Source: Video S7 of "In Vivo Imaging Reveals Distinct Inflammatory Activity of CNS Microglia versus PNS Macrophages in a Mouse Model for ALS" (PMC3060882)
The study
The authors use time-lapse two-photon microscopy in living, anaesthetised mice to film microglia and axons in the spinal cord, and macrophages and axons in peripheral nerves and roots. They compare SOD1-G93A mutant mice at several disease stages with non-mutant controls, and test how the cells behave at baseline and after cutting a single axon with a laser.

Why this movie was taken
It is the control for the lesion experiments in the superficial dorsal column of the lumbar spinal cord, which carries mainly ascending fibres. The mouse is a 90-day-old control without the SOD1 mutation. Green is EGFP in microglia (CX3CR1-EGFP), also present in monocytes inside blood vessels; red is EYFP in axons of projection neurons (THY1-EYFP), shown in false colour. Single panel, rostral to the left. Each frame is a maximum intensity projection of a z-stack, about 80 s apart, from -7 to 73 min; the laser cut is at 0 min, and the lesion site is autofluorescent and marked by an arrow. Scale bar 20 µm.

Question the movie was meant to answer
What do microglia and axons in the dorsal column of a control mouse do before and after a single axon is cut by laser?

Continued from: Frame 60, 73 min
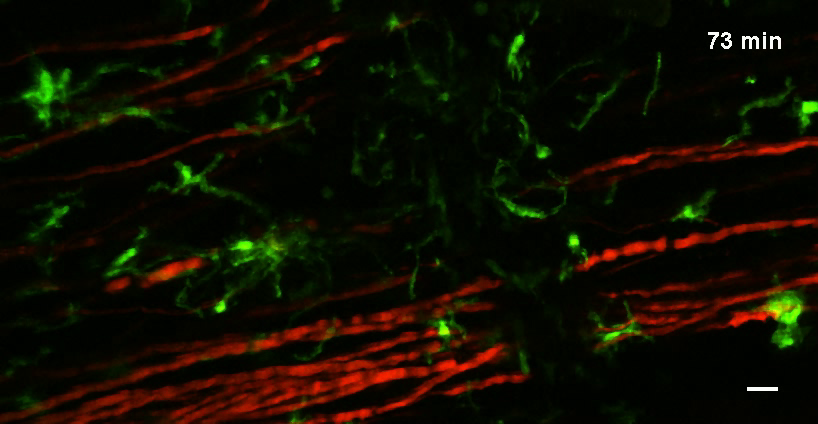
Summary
In the dorsal column, resident microglia keep their somata in place and survey the axons with motile processes. From -7 to 0 min they remodel these processes without a shared direction, while most axons continue across the vessel's shadow. After one axon is cut at 0 min, swollen-tipped processes appear near it within about a minute. The nearest cell withdraws processes pointing away by 5 to 7 min, and by 12 min converging processes form a tuft around the lesion that lasts to 73 min. ATP acting through P2Y12 is the likely cue, but it is not tested here. From about 36 min, microglial strands also run along a swollen fragment of the cut axon.

The axon breaks down on both sides of the cut. A gap opens about 30 µm caudal to it by 12 min. Rostrally, EYFP gathers into a swelling at 13 to 16 min, separated from the lesion by 20 min. By about 31 min most EYFP has gone out to the edge of the field, about 170 µm away, leaving two pieces that round up. Neighbouring axons show no lasting breaks.

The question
The movie answers this clearly for microglia and largely for axons. Before the cut (-7 to 0 min), microglia survey and axons are stable. Afterwards, nearby microglia send processes to the cut by 12 min and hold them there at 20, 57, 66 and 73 min, without any soma moving into it; microglia caudal to the vessel are not drawn in, although one body at the vessel's edge shifts about 12 µm toward the vessel between 15 and 31 min. The cut axon fragments in both directions within about 30 min, as known for other laser-cut spinal axons (PMC6588497), then changes slowly; uncut axons remain intact. Depth drifts, the cut fibre looks double in places, the baseline is short, and one lesion in one mouse shows neither variability, later degeneration nor any difference from SOD1 mutants.

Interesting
1. The soma-attached caudal side breaks first, by 12 min, before the cut-off rostral side separates at 17 to 20 min. I am fairly sure of both losses, because neighbouring axons keep their EYFP, but one axon cannot show that this order is general. Repeating the cut with a calcium sensor and a second axonal label would test it.

2. A microglial process repeatedly touches the edge of a stable, 5 µm axonal gap until about 26 min, then draws back and ends about 14 µm away. It may be sampling a node of Ranvier, which microglia prefer to internodes in slice culture (PMC8410814). The contacts are fairly secure; the node's identity and the reason for the withdrawal are not, and depth drift may contribute. Staining for Caspr and sodium channels, with contact rates in uncut animals, would test this.

3. Microglia contact the swollen fragment from about 36 min, and EGFP over it stays above the level in uninjured axons. This may be early wrapping of debris. Contact is likely, since no strand was there at 12 to 16 min when the same cell was equally bright; engulfment is unproven. Higher-resolution stacks with a lysosomal label, and axon breakdown delayed (for example in Wld-S mice), would test this.

